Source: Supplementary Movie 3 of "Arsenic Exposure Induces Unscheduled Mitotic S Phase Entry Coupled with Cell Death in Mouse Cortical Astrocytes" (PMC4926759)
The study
The authors culture astrocytes from the cerebral cortex of newborn Fucci transgenic mice, bring them into step by 3 days of serum starvation, return them to 10% serum with sodium arsenite (NaAsO2) at 0, 1, 2 or 4 µM, and follow the cell cycle and cell number by live imaging.

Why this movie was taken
It is one of four movies in the concentration series; the label in the frame says 2 µM NaAsO2. Single merged panel in pseudocolour: red is mKO2 fused to part of hCdt1, a marker of G1 phase; green is mAG fused to part of hGeminin, a marker of S, G2 and M phases; yellow is where both signals overlap. Widefield fluorescence, 20x objective, one image every 2 h. The study imaged from 1 to 73 h after exposure began; the printed clock, apparently hours:minutes of exposure, reads 13:00 in the first usable frame and 67:00 in the last. No scale bar is visible in the frames shown.

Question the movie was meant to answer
How do the red and green signals and the number of labelled cells behave over time in astrocytes exposed to 2 µM NaAsO2?

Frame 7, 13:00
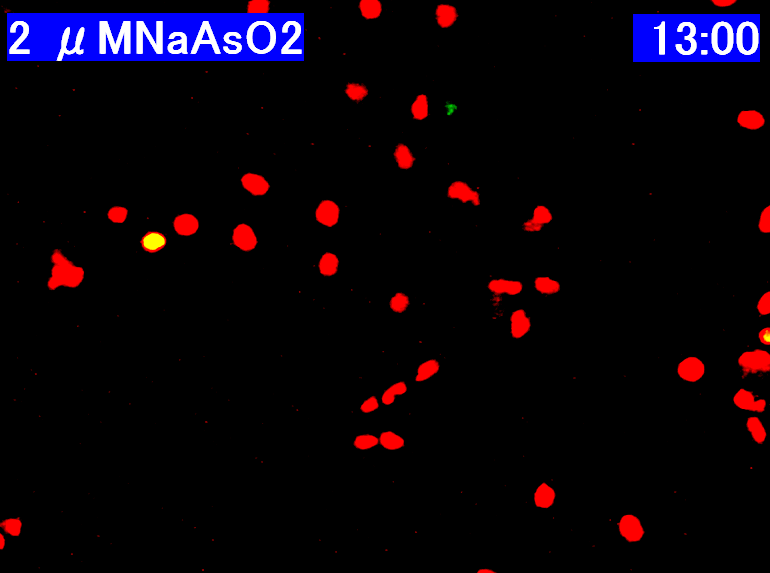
These are newborn mouse cortical astrocytes, each reporting its cell-cycle phase from its nucleus through two reciprocally degraded proteins. In Fucci cells generally, the ligase SCF-Skp2 destroys the hCdt1 probe once S phase begins, so mKO2 builds up in G1 and in quiescent cells. APC/C-Cdh1 destroys the hGeminin probe from late mitosis through G1, so mAG accumulates only from S phase to M. Both overlap briefly at the G1/S transition. Serum starvation parks astrocytes before S phase, and returned serum drives them back through cyclin-CDK signalling. The experiment asks whether 2 µM arsenite, which binds protein thiols and causes oxidative stress, alters that re-entry or the gain in cells.

At 13 h the population is still almost entirely before S phase: nearly all of about 40 labelled nuclei carry hCdt1 alone. Two carry both probes, which need not mean G1/S. The one among the nuclei has held hGeminin for about 6 h with hCdt1 undiminished, and others gained and lost hGeminin by 11 h. The untreated field shows no such overlap by 13 h, whereas the 4 µM field shows it in about 20 nuclei at 7 h, so arsenite stress is the likelier cause. Impaired proteasomal destruction is one possibility, since arsenite inhibits a proteasome subunit elsewhere (PMC8465394). The only hGeminin-only signal, small and ragged, lies where a dim hCdt1 nucleus stood at 9 h and may be a first S-phase cell. Untreated cells are also nearly all before S phase now, so this frame shows no arsenite delay.

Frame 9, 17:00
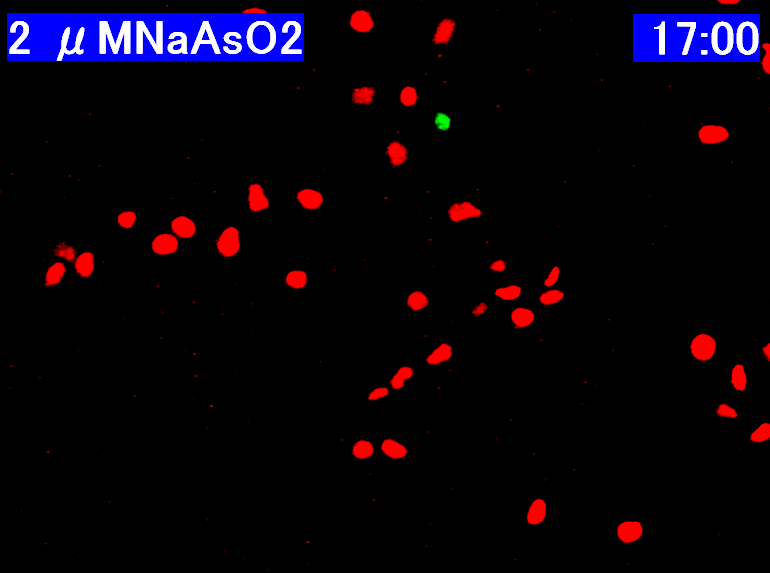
One astrocyte is now accumulating hGeminin, while another that carried both probes has lost hGeminin without entering S phase. The small hGeminin-only signal persists at 15 h and by 17 h fills out into a brighter, compact nucleus, nearly tripling in area since 13 h. It is therefore probably a living cell in early S phase with APC/C-Cdh1 shut off.

The double-labelled nucleus among its neighbours does the opposite: hGeminin shrinks to a speck by 15 h and is gone by 17 h, while hCdt1 remains. A cell entering S phase should lose hCdt1 instead, so this weighs further against G1/S. The loss fits recovery from a transient, arsenite-provoked failure to destroy hGeminin, because the many double-labelled nuclei in the 4 µM field also fade over these hours. A temporary drop in APC/C-Cdh1 activity or reduced proteasome capacity could both do this; the movie does not separate them. The edge cell leaves view, its fate unknown.

Several ragged patches resolve into separate nuclei, so they were probably weakly labelled cells. Others turn mottled as hCdt1 falls near the display threshold. I see no clear division, and most cells remain hCdt1-positive.

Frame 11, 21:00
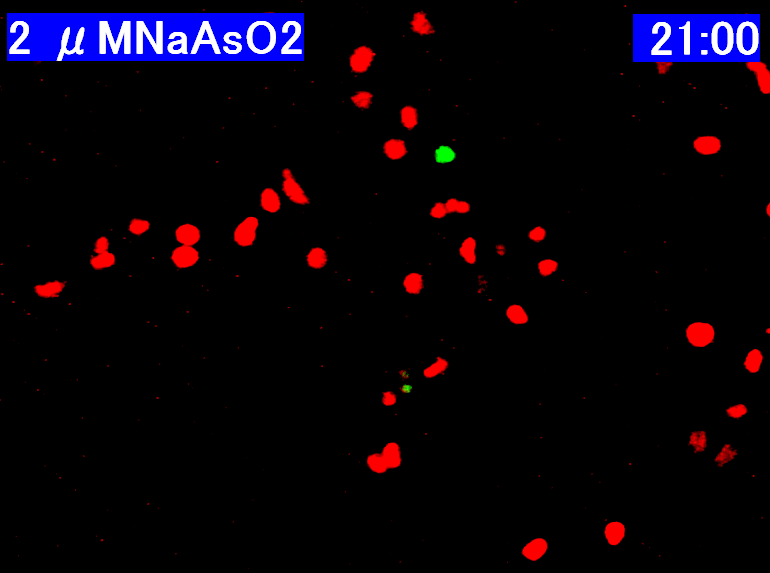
One astrocyte advances through S phase while a second site probably begins to enter it, but most of the population still waits in G1 or quiescence. The lone hGeminin-positive nucleus brightens and enlarges steadily, which supports a living cell with APC/C-Cdh1 still off. Below the central cluster, a two-lobed hCdt1-positive nucleus, or two touching nuclei, holds its signal through 19 h. By 21 h it has lost most hCdt1, leaving two small spots with faint hGeminin. That is the expected G1/S exchange, though a shrinking, dying nucleus is not excluded.

Two small nuclei in the central cluster also lose most hCdt1 without visible hGeminin. They may be starting S phase below the display threshold, or failing. Conversely, two neighbours toward one edge gain hCdt1 from near darkness. They are probably newborn daughters rebuilding the probe: an hGeminin-positive nucleus held this place from 1 to 11 h and lost its probe by 13 h, and the pair now appears on either side of its last position. Such a mother was already past S-phase entry when arsenite was added. The 6 to 8 h dark interval is plausible, because an untreated cell in the control movie showed its paired hCdt1 nuclei about 8 to 10 h after losing hGeminin. The number of labelled cells barely changes.

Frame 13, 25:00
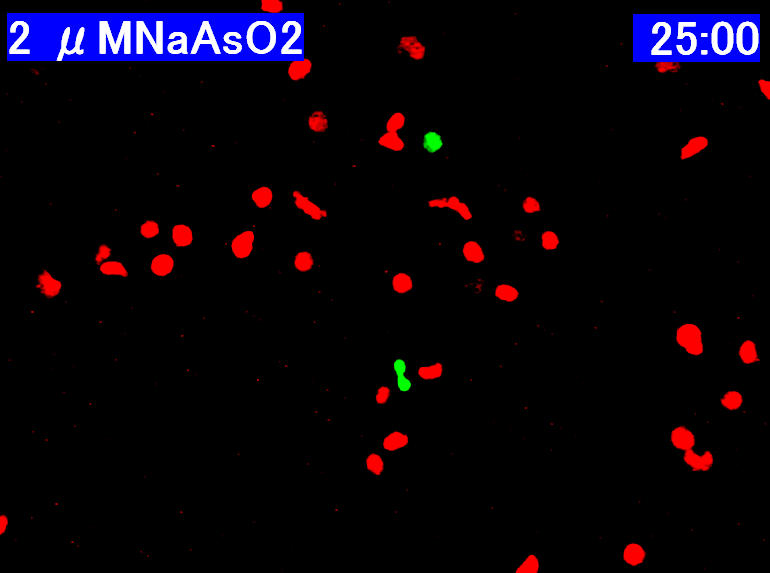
A second astrocyte has now committed to S phase: the two-lobed nucleus that was losing hCdt1 at 21 h is strongly hGeminin-positive by 23 h and keeps that signal at 25 h, with no hCdt1 visible. This makes the dying-nucleus alternative unlikely. Its linked lobes are probably one constricted nucleus, or two nuclei sharing a cytoplasm and cycling together. They are not separating daughters, because the lobes predate hGeminin, which is destroyed in late mitosis.

The first S/G2 cell stays hGeminin-positive without dividing. The two dim central nuclei still show neither hGeminin nor recovered hCdt1, so S-phase entry, which I suggested, looks less likely than weak expression or declining health. The dim neighbours near one edge instead gain hCdt1, as expected of cells holding in G1.

Below the bilobed cell, two touching hCdt1-positive nuclei move apart. This is migration rather than division, since neither passed through an hGeminin phase. Most cells remain before S phase.

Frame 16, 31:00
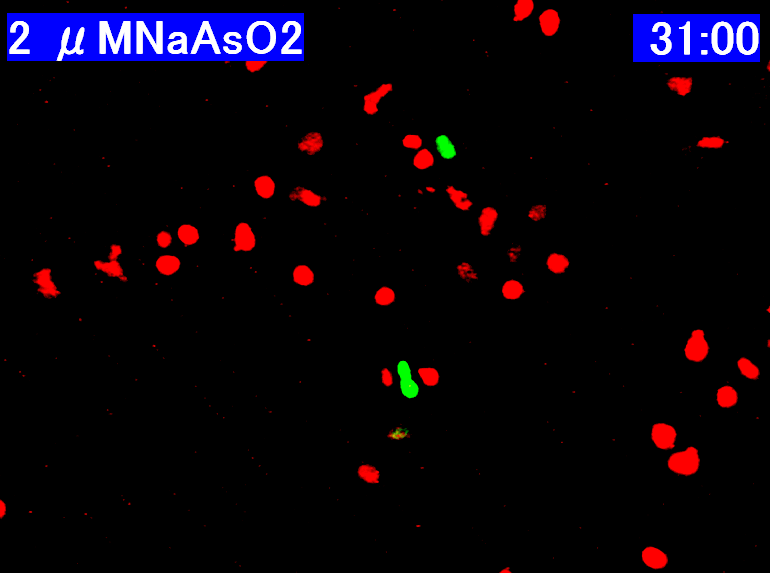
A third astrocyte is now probably crossing into S phase. The nucleus just below the bilobed cell is still solidly hCdt1-positive at 29 h, but by 31 h it has shrunk to a patchy remnant with hGeminin mixed in. That overlap is what SCF-Skp2 switching on while APC/C-Cdh1 switches off should give. The bilobed cell looked like this at 21 h before hGeminin filled it, but an earlier double-labelled cell fell back, so commitment needs confirming. Here, unlike in that cell, hCdt1 is being lost.

The two established S/G2/M cells keep hGeminin and still do not divide. The first has carried it for about 18 h. That is not yet evidence of slowing: several astrocytes in the untreated movie hold hGeminin for about 20 to 26 h. A G2 delay, reported for 5 µM arsenite in human fibroblasts (PMC1570045), would have to show as a longer hold than that.

The two dim central nuclei regain some hCdt1, which favours living, weakly expressing G1 cells over the declining health I suggested. Two hCdt1-positive cells migrate in across an edge, so their arrival is not proliferation.

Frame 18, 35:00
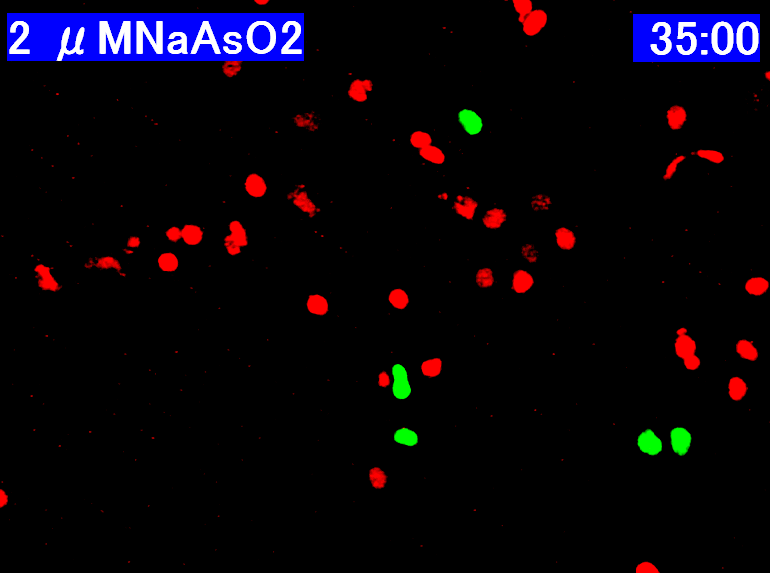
Two neighbouring astrocyte nuclei cross from G1 into S phase together, the clearest transition so far. Both are solidly hCdt1-positive at 31 h, carry both probes at 33 h and show only hGeminin by 35 h, so SCF-Skp2 has cleared hCdt1 while APC/C-Cdh1 has shut off. They are the two neighbours that gained hCdt1 together at 19 to 21 h, where an hGeminin-positive nucleus had stood until 11 h, so they are probably sisters entering S phase about 20 h after their birth. Two nuclei in one cytoplasm, exposed to the same cyclin-CDK activity, remain possible. The cell below the bilobed one also keeps hGeminin without hCdt1, confirming its commitment. So 2 µM arsenite does not block S-phase entry outright, although most nuclei still hold hCdt1.

No hGeminin-positive cell divides, and the first has now carried the probe for about 20 h. One dim central nucleus regains more hCdt1, again favouring a living G1 cell. Far from that cluster, an elongated hCdt1-positive nucleus draws out into two thinly linked pieces. Without an hGeminin phase this is not normal mitosis; it is probably nuclear stretching or fragmentation.

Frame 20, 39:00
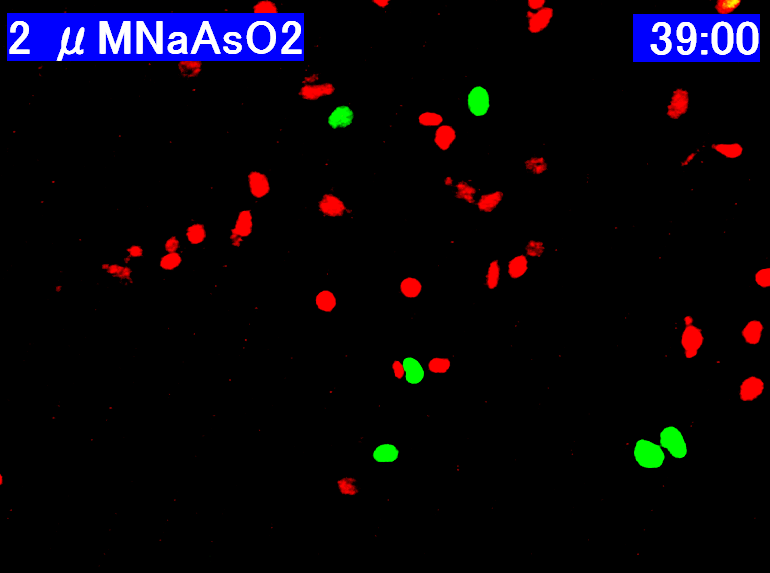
S-phase entry continues to spread: a sixth astrocyte has committed, and again none divides. A faint, mottled hCdt1 nucleus above the central cluster shows patchy hGeminin without visible hCdt1 at 37 h and is nearly filled by 39 h, so weak hCdt1 signal can mark a living cell nearing S phase. A cell at one edge carries both probes, possibly at G1/S, but it is only partly in view.

Two other nuclei, one beside the central cluster and one at the far side, lose almost all hCdt1 without visible hGeminin. They may be in the dark gap of early S phase, as SCF-Skp2 clears hCdt1 before hGeminin accumulates, or they may be dying.

The paired nuclei enlarge, fitting growth through S phase. The bilobed nucleus becomes a compact bean shape, favouring one constricted nucleus. The first cell has held hGeminin for about 24 to 26 h. That is at the upper end of the 20 to 26 h seen in untreated cells, so slow S/G2 progression is possible but not yet shown. One piece of the stretched nucleus dwindles, further weakening division there.

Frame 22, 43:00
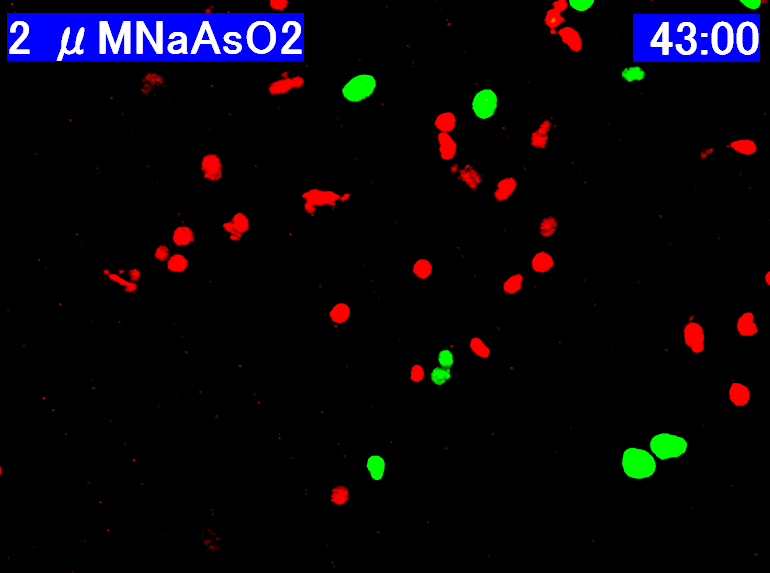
The bilobed astrocyte may be the first to attempt division. After about 20 h with hGeminin, its nucleus bends at 41 h and by 43 h is two small, dimmer bodies. Fading hGeminin would fit new daughters in which APC/C is reactivating, but the pieces look uneven and this nucleus was lobed before, so renewed constriction or fragmentation remains possible. Loss of hGeminin followed by hCdt1 in both would support division.

S-phase entry also continues. An upper nucleus probably swaps mottled hCdt1 at 41 h for patchy hGeminin at 43 h, while the sixth committed cell brightens and enlarges as the probe accumulates. Two hGeminin-positive nuclei at the top edge may include the earlier double-labelled cell, but it left view at 41 h.

The first S/G2 cell still has not divided after about 28 h. A dim nucleus near the central cluster regains hCdt1, favouring continued G1. Another nucleus nearby becomes jagged, perhaps from deformation during migration or stress; most cells still hold hCdt1.

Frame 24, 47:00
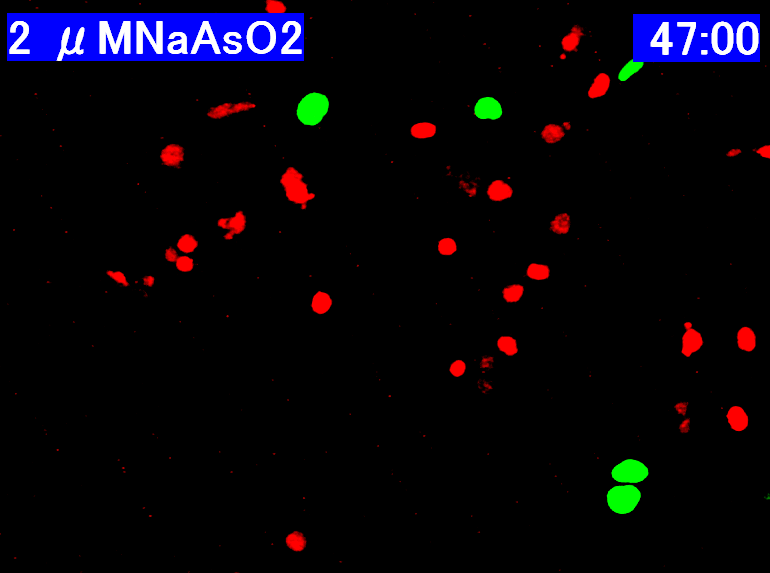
The bilobed astrocyte has probably completed the first division of the movie. Its two bodies lose almost all hGeminin by 45 h, as expected when APC/C destroys the probe at mitotic exit. By 47 h two faint hCdt1 patches appear at about the same place, consistent with daughters rebuilding the probe in G1. That outweighs the fragmentation reading, so 2 µM arsenite does not prevent every cell from finishing S/G2/M, which took this one about 20 h.

The cell below it may be following: its nucleus becomes compact and round at 45 h and loses its signal by 47 h. Daughters in the dark early-G1 gap would look like this, but so would death or detachment. Near the paired nuclei, two more faint hCdt1 bodies emerge, perhaps newborn cells, though I saw no hGeminin-positive mother.

The first S/G2 cell and the paired nuclei still hold hGeminin, so progression is very uneven. In the upper field, one of two touching hCdt1 nuclei is no longer distinct, through hCdt1 loss or overlap.

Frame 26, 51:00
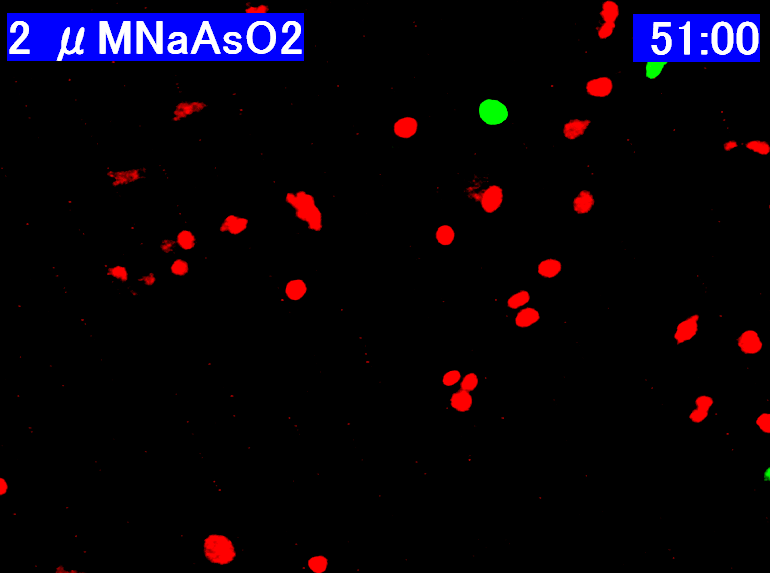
The bilobed cell's daughters are now rebuilding hCdt1, which strengthens the case that some cells finish division at 2 µM arsenite. The two faint patches left where it divided brighten by 49 h and are solid, compact nuclei by 51 h, as expected of daughters with Skp2 activity low and APC/C-Cdh1 on. The faint pair near the former paired nuclei brightens in step, but by 49 h its halves are joined as a dumbbell and its mother was never seen, so one constricted nucleus is as likely as sisters.

More cells are leaving S/G2/M. Both paired nuclei lose hGeminin by 49 h, and the larger upper hGeminin-positive nucleus, round at 49 h, loses it by 51 h. Near the lower edge a further faint, ragged hGeminin nucleus shows at 49 h and is dark by 51 h. Synchronous loss in the pair fits shared mitotic exit, but no daughters are visible yet. That does not imply death: an untreated cell stayed dark for about 8 to 10 h before its paired hCdt1 nuclei appeared.

Another upper cell still holds hGeminin, with a little more at two edges. Near the centre, one hCdt1-positive nucleus migrates up to a neighbour, mimicking a newborn pair, and a large one near the lower edge has probably migrated in.

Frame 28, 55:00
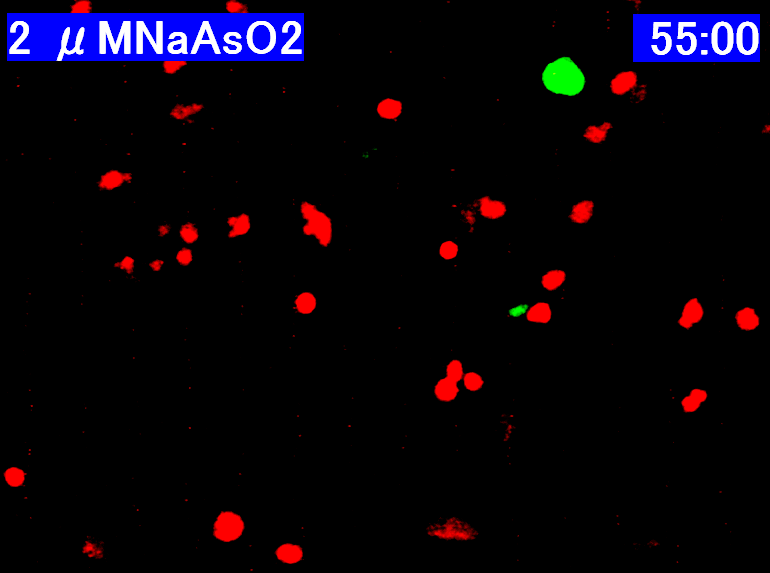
Another astrocyte has probably just entered S phase. In the close pair right of centre, one nucleus is solidly hCdt1-positive at 53 h, and by 55 h a small hGeminin-only signal sits in its place. SCF-Skp2 would have cleared hCdt1 within one imaging interval as hGeminin built up, so G1 exit can still be brisk in arsenite. The other nucleus keeps hCdt1, so neighbours are not obligatorily synchronised. The new signal is small and irregular, so commitment needs confirming.

A much larger hGeminin-positive nucleus now lies at the top. It may be the upper S/G2 cell after migrating and enlarging, or the cell last seen at the label re-emerging while the first lost its probe.

Near the lower edge, hCdt1 begins to return at the spot where the ragged hGeminin nucleus faded at 49 h: scattered signal at 53 h becomes one broad, mottled nucleus at 55 h. This is probably the same cell back in G1 after losing hGeminin, and so far it shows one nucleus rather than two. Other faint patches in the lower field and a mottled nucleus at upper left also fit G1 accumulation, but I cannot link them to the vanished hGeminin-positive cells. Most cells remain in G1 or quiescence.

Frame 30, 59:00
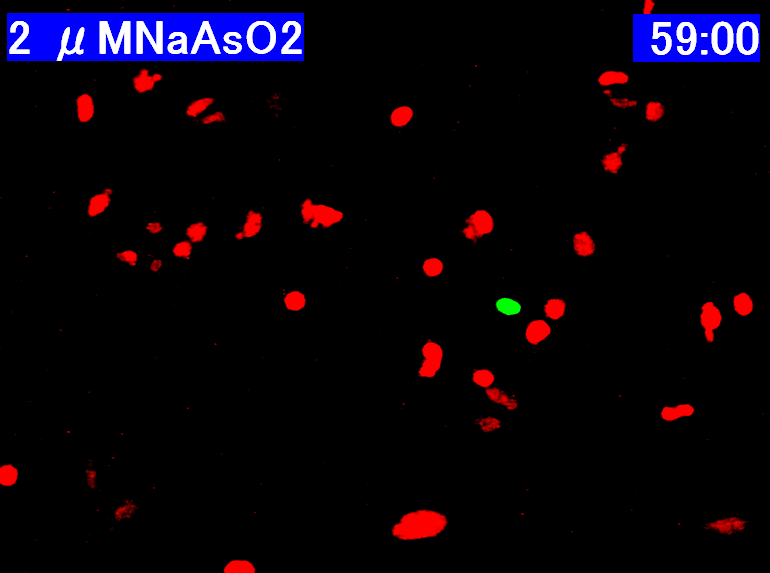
The upper astrocyte with the very large hGeminin-positive nucleus has probably left S/G2/M: its probe is full strength at 55 h and gone by 57 h. Such abrupt loss fits APC/C activation at mitotic exit, but no clear daughter pair appears, so detachment or death is also possible. The faint hCdt1 patch brightening nearby was already there at 55 h, so it is no proof of a birth.

The small hGeminin signal right of centre becomes a smooth, bright nucleus by 57 h and persists at 59 h, confirming S-phase commitment. It is now the only hGeminin-positive cell visible, so few cells are cycling.

hCdt1 meanwhile builds up elsewhere. The large nucleus near the lower edge fills from mottled to solid as a single body about three times the typical nuclear area. If it is the nucleus that lost hGeminin there at 49 h, it probably returned to G1 without dividing, which would leave a polyploid cell; DNA content is not measured here, and spreading could add to its size. Two faint bodies below the central trio brighten together, perhaps daughters rebuilding the probe, though their mother is untraced. Cells also move out from behind the label and off the lower edge, so the count partly reflects migration.

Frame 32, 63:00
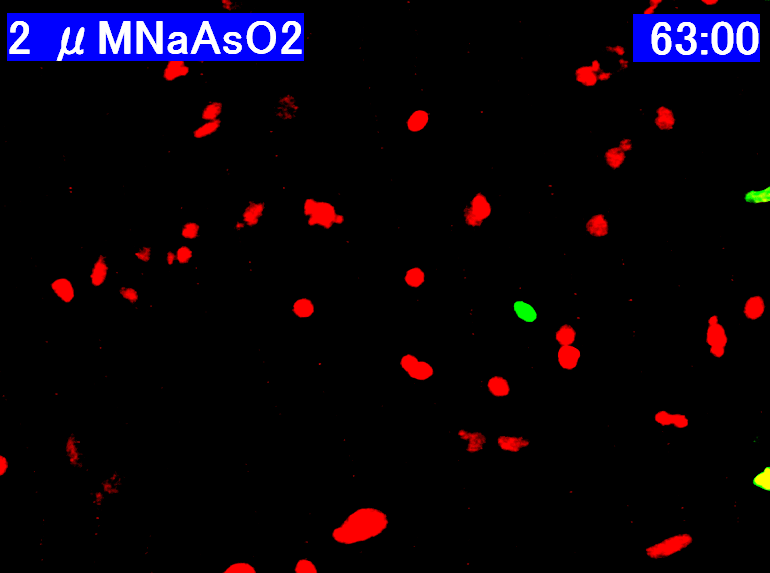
The cell right of centre is still the only clear S/G2 cell late in exposure, keeping hGeminin without hCdt1 for about 8 h. Two cells carrying both probes have also come partly into view at the right-hand edge. The lower one, a sliver at 61 h, has strong hCdt1 and hGeminin together. The upper, first visible at 63 h, is mostly hGeminin with some residual hCdt1. Both could be near G1/S, but both are elongated and cut off by the edge, and double labelling was also a passing stress-like state earlier in this exposure. Both probably migrated in, so they prove neither new births nor commitment.

The two faint bodies below the central trio persist, move apart by 63 h, and one gains hCdt1. That fits two separate G1 cells and remains compatible with daughters. An elongated nucleus near the lower edge also fills with hCdt1. In the upper right, an arc of hCdt1 fragments lies beside an intact nucleus, perhaps a neighbour's nucleus breaking up. At upper left, an hCdt1-positive cell travels several nuclear lengths, showing that lack of S-phase entry does not mean immobility. No division is visible.

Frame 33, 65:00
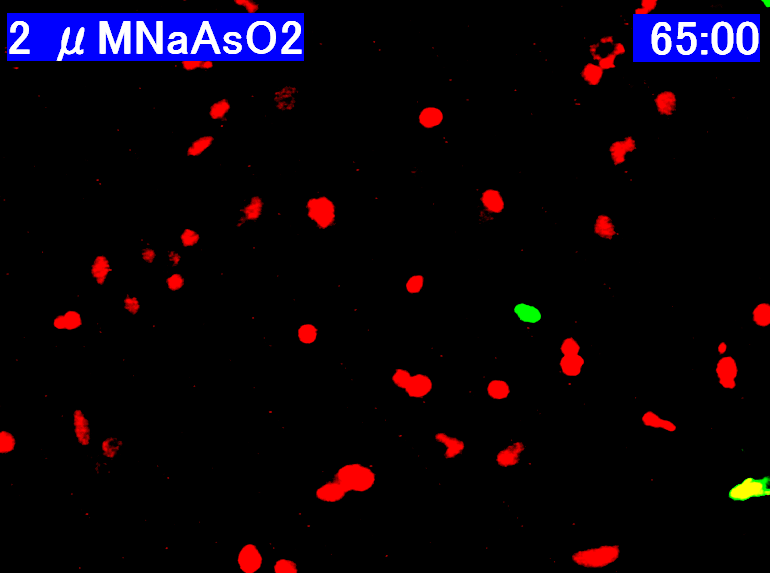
The astrocyte at the lower right-hand edge still carries both probes at full display strength. Now more fully in view, it shows hGeminin reaching beyond the hCdt1-rich core. That overlap has lasted at least 4 h, whereas the cell right of centre lost hCdt1 within one interval. Slow SCF-Skp2 activation could explain it, but signal outside the nucleus fits a stressed cell with unprocessed probe or autofluorescence better than a clean G1/S transition. In the 4 µM field a double-labelled cell similarly fills its cytoplasm with signal. The upper edge cell leaves view, so its fate is unknown.

The cell right of centre has kept hGeminin for about 10 h without dividing, well within the untreated range. The two faint bodies below the central trio both gain hCdt1, strengthening their reading as G1 cells.

The large lower nucleus migrates inward and becomes two unequal lobes, while one near the right edge sheds a small piece. Both stay hCdt1-positive without hGeminin, so nuclear constriction, blebbing or an overlapping neighbour is likelier than mitosis. In the upper right the arc of hCdt1 fragments closes into a ring beside an intact nucleus, probably a fragmenting, dying cell or probe outside a nucleus. Most cells remain in G1 or quiescence.

